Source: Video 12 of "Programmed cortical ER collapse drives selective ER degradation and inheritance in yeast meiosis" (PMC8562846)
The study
The authors film living diploid budding yeast (SK1 strain) in sporulation medium, as they go through the two meiotic divisions and form spores, and test which proteins affect the shape and position of the ER. In yeast, ER lies around the nucleus (perinuclear) and beneath the plasma membrane (cortical).

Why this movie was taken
It shows a mutant, rtn1Δ rtn2Δ yop1Δ, lacking both reticulons and the reticulon-like protein Yop1, which bend ER membrane and are needed for normal ER tubules. A separate movie shows a wild-type cell with the same markers. GFP-HDEL (green) marks the ER lumen; Htb1-mCherry (magenta) is a histone and marks chromatin. Single panel, time-lapse wide-field epifluorescence at 30°C, one image every 10 min for 14 h (85 frames); the clock in the frames gives hours:minutes. Scale bar 2 µm.

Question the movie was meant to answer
In a cell without these proteins, how are the shape and position of the ER over time related to the state of the chromatin?

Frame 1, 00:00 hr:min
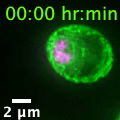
This diploid yeast cell is poised before its meiotic divisions: Htb1-mCherry reports a single chromatin mass, so meiosis I segregation has not happened. The nucleus sits against one end of the cell. Its chromatin is uneven and two-lobed, with a histone-poor pocket that is possibly the nucleolus; meiotic prophase is plausible, but the histone marker alone cannot separate it from an earlier stage.

GFP-HDEL fills the lumen of one connected ER with two main domains. Most signal lies in a thick, nearly continuous cortical layer beneath the plasma membrane, while a fainter perinuclear line bounds the chromatin on its inward side. The weakly labelled region opposite the nucleus is probably vacuole, and the short bright streak between them may be internal ER.

Normally, tethers hold cortical ER at the plasma membrane, while reticulons and Yop1 wedge into the bilayer, stabilizing tubules and sheet edges. Without them, yeast cortical ER is known from vegetative cells to become more sheet-like, which fits the broad rim here, although wide-field blur could also merge fine tubules.

Two nuclear divisions should package four genomes into spores, requiring the ER to be redistributed. The chromatin acts as the clock: the test is whether, and when, this ER can reshape or leave the cortex without its curvature proteins.

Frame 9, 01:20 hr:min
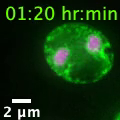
The cell has completed chromosome segregation in what is almost certainly meiosis I. Htb1-mCherry stayed as one mass until 00:40, stretched across the cell at 00:50 and formed two similarly sized masses by 01:00, consistent with rapid anaphase spindle elongation. GFP-HDEL flanks the stretched chromatin, as expected for closed nuclear division, in which the envelope elongates with the spindle. It now outlines each mass, although a thin connection between the nuclei could be unresolved.

The cortical ER reorganizes alongside this division. Its broad layer becomes patchier around anaphase and, by 01:20, is a thinner, interrupted rim with thickened clumps, some reaching inward beside the nuclei. Local membrane coalescence or partial loss of plasma-membrane contacts could explain this; a focal shift may exaggerate the gaps. The wild-type cell of the companion movie gathers its ER at this two-nucleus stage into a few long, smooth, bright cables instead; such cables are not evident here, which fits poorer ER bundling without curvature proteins, though this compares only one cell of each.

Lacking reticulons and Yop1 therefore does not freeze this ER, but much remains cortical, so there is no wholesale collapse after this first division.

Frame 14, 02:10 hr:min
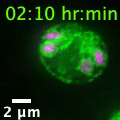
The cell has completed what is almost certainly meiosis II, and its ER has moved substantially inward in step. The two Htb1-mCherry masses approach each other by 01:30, stretch into an overlapping band at 01:40 and resolve into four by 02:00, two at each end. Both spindles probably elongated along a similar axis, so each pair may contain one product of each nucleus.

The cortical layer is already thinner at 01:30, most clearly beside the probable vacuole, one interval before the chromatin visibly stretches; the change in nuclear positions then means a tilt or focal shift could contribute. From 01:40, fine ER strands cross the cytoplasm and GFP-HDEL gathers around the dividing nuclei. Total GFP-HDEL stays within about 3% from 01:20 to 02:10 while the cortical share falls, so the ER is mainly being redistributed rather than lost. By 02:10, bright sheet-like and ring-like internal ER joins the nuclear regions, and a thin, beaded cortical rim remains. Loss of plasma-membrane tethering plus coalescence is a plausible cause.

Lacking reticulons and Yop1 thus does not prevent withdrawal around anaphase II. The wild-type cell of the companion movie also withdraws most ER as its two nuclei begin to divide and also keeps a faint rim, so a remnant alone is not a mutant defect. The internal rings may be ER wrapping unlabelled organelles or perforated sheets.

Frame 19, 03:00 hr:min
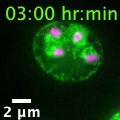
The cell appears to pass from ER withdrawal to partitioning into four future spores. Until 02:40 the four Htb1-mCherry masses stay near the cell edge, while GFP-HDEL thickens into a dense arc between them, curving around the probable vacuole. By 02:50 this arrangement breaks up within one frame interval: three nuclei lie farther inward, and the arc divides into separate ER patches. By 03:00 the chromatin is more compact and each nucleus has its own ER, ring-like beside one of them.

This fits closure of the prospore membranes, the double membranes that grow around each nucleus in late meiosis II. Those membranes are unlabelled here, but in the companion wild-type movie that labels them they lie elongated along the cell edge with ER between them, then round up into separate packets within about 20 minutes. Some cell rotation could contribute.

A thin, beaded cortical rim persists, now visible around most of the cell, so some ER has stayed at the plasma membrane. Wild-type cells also keep a faint rim at this stage; this one looks clearer beside the probable vacuole, but one cell of each cannot establish a difference. If closure has happened, this ER is outside the spores and would not be inherited. The vacuole region shows no clear lysis yet.

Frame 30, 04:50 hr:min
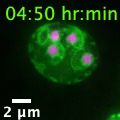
Each nucleus now appears to be building its own spore ER. GFP-HDEL still sits in dense clumps beside the chromatin at 03:20, then spreads into thin curved shells enclosing a larger volume: first around the upper two nuclei at 03:40, then around the other two by about 04:10-04:30. The fourth, nearest the cell edge, goes from a small lobe to a broad hollow shell. Chromatin becomes rounder and sits to one side within or against these outlines.

This fits inherited ER spreading beneath new spore plasma membranes while the spores enlarge, supporting closure. New cortical ER can therefore apparently form without reticulons and Yop1. Some smaller loops could instead be ER around spore vacuoles; no marker separates these.

Outside the spores, the mother's cortical ER persists for nearly two hours as beads and short segments, more interrupted by 04:50, with a small loop visible from 03:10. The vacuole region stays distinct, so lysis is still not evident; overall dimming may be bleaching.

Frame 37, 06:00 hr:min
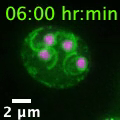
The spores are maturing rather than dividing: their ER settles into smoother, more peripheral shells while the four Htb1-mCherry masses stay compact, rounded and off-centre. The loop beside the upper-left nucleus loses its nucleus-facing side between about 05:10 and 05:40, and its outer side becomes a broad arc around a larger space. Beneath the neighbouring nucleus, the small loop opens into an arc at 05:10, closes again at 05:30 and is a single smooth arc from 05:40. From 05:40 to 06:00 little more changes.

ER probably spreads and flattens against each growing spore plasma membrane as new contacts form, again without reticulons and Yop1. The second loop's brief return suggests that part of its opening and closing comes from shifts in focal plane, so these loops could still have been ER around spore vacuoles. The arcs are not fully closed on the nuclear side, where ER may be sparse or out of focus.

Outside the spores, the mother's beaded cortical ER and its small loop near the edge persist, so lysis has still not evidently cleared this uninherited ER, three hours after probable closure.

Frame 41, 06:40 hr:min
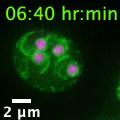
The spores remain in a slow maturation phase. Their four Htb1-mCherry masses stay compact, with only the two left nuclei drawing slightly closer (about 1.6 to 1.4 µm between centres), while the ER redistributes modestly. In the spore nearest the cell edge, the fairly even GFP-HDEL shell becomes lopsided by 06:10: a thick, bright segment forms on the side facing its neighbour and persists, while the rest becomes fainter and patchy. ER may be accumulating or flattening into a sheet there, although a small tilt or focal change could look similar. A faint GFP-HDEL halo around the chromatin fits a retained perinuclear domain, so each spore probably has both perinuclear and cortical ER.

Outside the spores, the mother's longer cortical segment breaks into beads, and its small loop looks clump-like only at 06:40. This could be slow fragmentation of untended ER, but the remnant persists without evident lysis, and the chromatin shows no matching change.

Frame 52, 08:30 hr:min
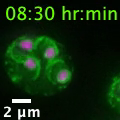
The spores are still maturing, but their nuclei no longer hold fixed positions. The upper-left nucleus, nearly touching the one below at 06:40, moves away from about 07:20, so their centres separate from about 1.4 µm to 2.0 µm by 08:30, and it lies closer to its spore's outer edge. Its Htb1-mCherry mass looks oblong intermittently from about 07:30, but no chromatin divides. Spore growth or rotation could shift the nucleus, as could a tilt of the whole cell.

In the upper-right spore, GFP-HDEL gradually consolidates into a broad arch, clearest from 08:10, bulging against the cell edge. This probably reflects continued spreading of spore cortical ER, without reticulons and Yop1. Around the nucleus nearest the cell edge, a clearer GFP-HDEL rim strengthens the case for separate perinuclear and cortical domains.

Outside the spores, the mother's beads become sparser and fainter, especially along the spore-free edge, while one clump persists. Slow breakdown, bleaching or defocus could explain this. Diffuse signal still fills the spore-free region, probably largely the mother's vacuole, without an abrupt step; since GFP resists vacuolar proteases (PMC6711709), this does not tell whether the vacuole has lysed.

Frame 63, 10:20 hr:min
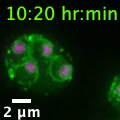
The spores are still maturing, with ER shells in the lower-left spore and the one nearest the cell edge becoming more complete. The lower-left arc extends around its far side by 09:40 and remains nearly closed. This fits spore cortical ER spreading beneath the plasma membrane without reticulons and Yop1. The upper two spores' shells now meet along a shared border, as expected for neighbours pressed together.

Between 09:40 and 10:00, the upper-left spore's smooth outer arc becomes broken and its nucleus shifts outward, while brighter beads appear along the mother's edge, including a thick clump beside the lower-left spore. Such simultaneous changes suggest a small roll or focal shift, though ER coalescence could contribute to the clump. Uninherited ER therefore remains over seven hours after probable closure; a wild-type cell in the companion movie also keeps beads outside its spores this long, so persistence alone does not point to the missing curvature proteins.

Chromatin stays compact and undivided. Diffuse signal in the spore-free region continues without a step, but cannot by itself show whether the mother's vacuole is intact.

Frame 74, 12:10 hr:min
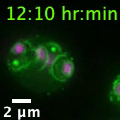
The tetrad abruptly changes orientation, then settles, while its chromatin stays undivided. The inner nuclei begin shifting at 11:10-11:20, and by 11:30 the lower-left and upper-right nuclei, over 2 µm apart just before, lie about 1 µm apart between the other two, which barely move and stay about 5.3 µm from each other. This fits a roll about the axis joining the outer spores. One Htb1-mCherry mass is now faint, probably because it has left focus.

Outside the spores, the mother's beads become much sparser by 11:30, and a few remain along the spore-free edge. Two bright GFP-HDEL bodies become compact and round by 12:10, perhaps the earlier elongated clumps coalescing or seen end-on. In wild-type yeast, vacuolar lysis eliminates excluded nuclear material after spore formation (PMC6711709), and in a companion wild-type movie Ist2-marked ER at the mother's edge disappears as the vacuole-membrane outline is lost. Lysis could thus explain this sudden shift and bead loss, but so could rolling alone. The diffuse signal shows no step at 11:30, which is weak evidence either way since GFP resists vacuolar proteases.

The spore nearest the cell edge keeps a smooth, almost closed ER shell around its nucleus, so its inherited ER stays intact without reticulons and Yop1.

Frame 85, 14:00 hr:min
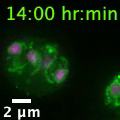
The ER left outside the spores now behaves as loose, mobile pieces, while the chromatin stays undivided. From 12:50, compact GFP-HDEL bodies change place between frames: one appears beneath the second nucleus at 12:50 and again at 13:20, another lies in the spore-free region at 13:00-13:10, is missing at 13:20, and several clumps there at 13:40 are gone by 13:50. The upper body splits or resolves into two by 13:10. Individual bodies cannot be tracked at this interval, but such jumps fit drifting fragments better than ER tethered to the plasma membrane. That they enter a region earlier free of them would fit a mother cell whose vacuole has lysed, yet lysis remains unproven.

The spores' own ER arcs largely persist. The outer spore's smooth shell becomes patchy only at 14:00, as its nucleus shifts, so a small rotation or focus change is likelier than ER breakdown.

Across the movie, then, ER withdrawal accompanies anaphase II and spores form new peripheral ER without reticulons and Yop1. Remnants stay outside for hours, as they also do in the companion wild-type cell, so they do not by themselves show a detachment defect.

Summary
This cell moves its ER inward as its chromatin divides, then rebuilds peripheral ER in the spores. At 00:00 it has one chromatin mass, and GFP-HDEL forms a thick layer beneath the plasma membrane. Chromatin stretches at 00:50 and forms two masses by 01:00 (probably anaphase I), while the cortical layer becomes patchy and clumped but stays largely in place. The cortex is clearly thinner by 01:30; chromatin stretches again at 01:40 and forms four masses by 02:00 (probably anaphase II), as ER gathers inside and only a thin beaded rim remains. Total GFP-HDEL barely changes during this step, so ER is redistributed rather than lost. Around 02:50-03:00 the internal ER splits among the nuclei, fitting prospore-membrane closure, although that membrane is unlabelled. From 03:40 to about 06:00, ER in each presumed spore spreads into curved shells, which then change slowly while chromatin stays compact. ER outside the spores persists as beads and clumps. After an abrupt roll of the tetrad near 11:30, the remnants are sparser and mobile; vacuolar lysis could contribute but is not demonstrated.

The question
The movie answers partly. In this cell, ER changes are timed to chromatin division: the cortex is thick with one mass (00:00), interrupted but still prominent with two (01:20), thinner just before the second stretch (01:30), and mostly cleared with four (02:10, 03:00). Major withdrawal therefore does not need Rtn1, Rtn2 or Yop1, and neither does forming new peripheral ER (06:00, 10:20). The companion wild-type cell follows the same order, and also keeps a thin cortical rim and beads outside its spores to 14:00, so the remnant is not in itself a mutant trait. What differs by eye is the ER between the divisions, which forms long bright cables in the wild type but a clumpy rim here, and a rim that looks clearer on the vacuole side afterwards. Whether ER shape, retention or exact timing truly differ needs many cells; withdrawal starting one interval before the second stretch is at the limit of 10-minute sampling. The relation is temporal, not causal, and wide-field imaging cannot separate tubules from sheets or show membrane contacts directly.

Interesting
First, ER outside the spores remains visible for about 11 hours after probable closure, as it does in the wild-type companion. Retained plasma-membrane contacts could hold it there, or GFP may outlast its membrane; confidence is moderate in persistence, low in cause. Test with a vacuolar membrane marker, an ER membrane marker and a plasma membrane-ER tether, in both strains.

Second, spore chromatin sits off-centre, often near the spore edge (06:00, 10:20). Spore vacuoles could displace the nucleus, or spindle-pole attachment to the prospore membrane could bias it. The position is clear, the cause speculative; label vacuoles, spindle poles and spore membrane in three dimensions.

Third, this cell's total GFP-HDEL falls to about 44% of its starting value by 14:00, while Htb1-mCherry falls to about 60%. Selective ER autophagy is known to degrade ER during yeast gametogenesis (PMC13720134) and could contribute, but the two fluorophores may bleach differently and the focal plane shifts. Confidence is low; measure total GFP in volume stacks against bleaching controls, with ER-autophagy mutants such as atg40Δ.

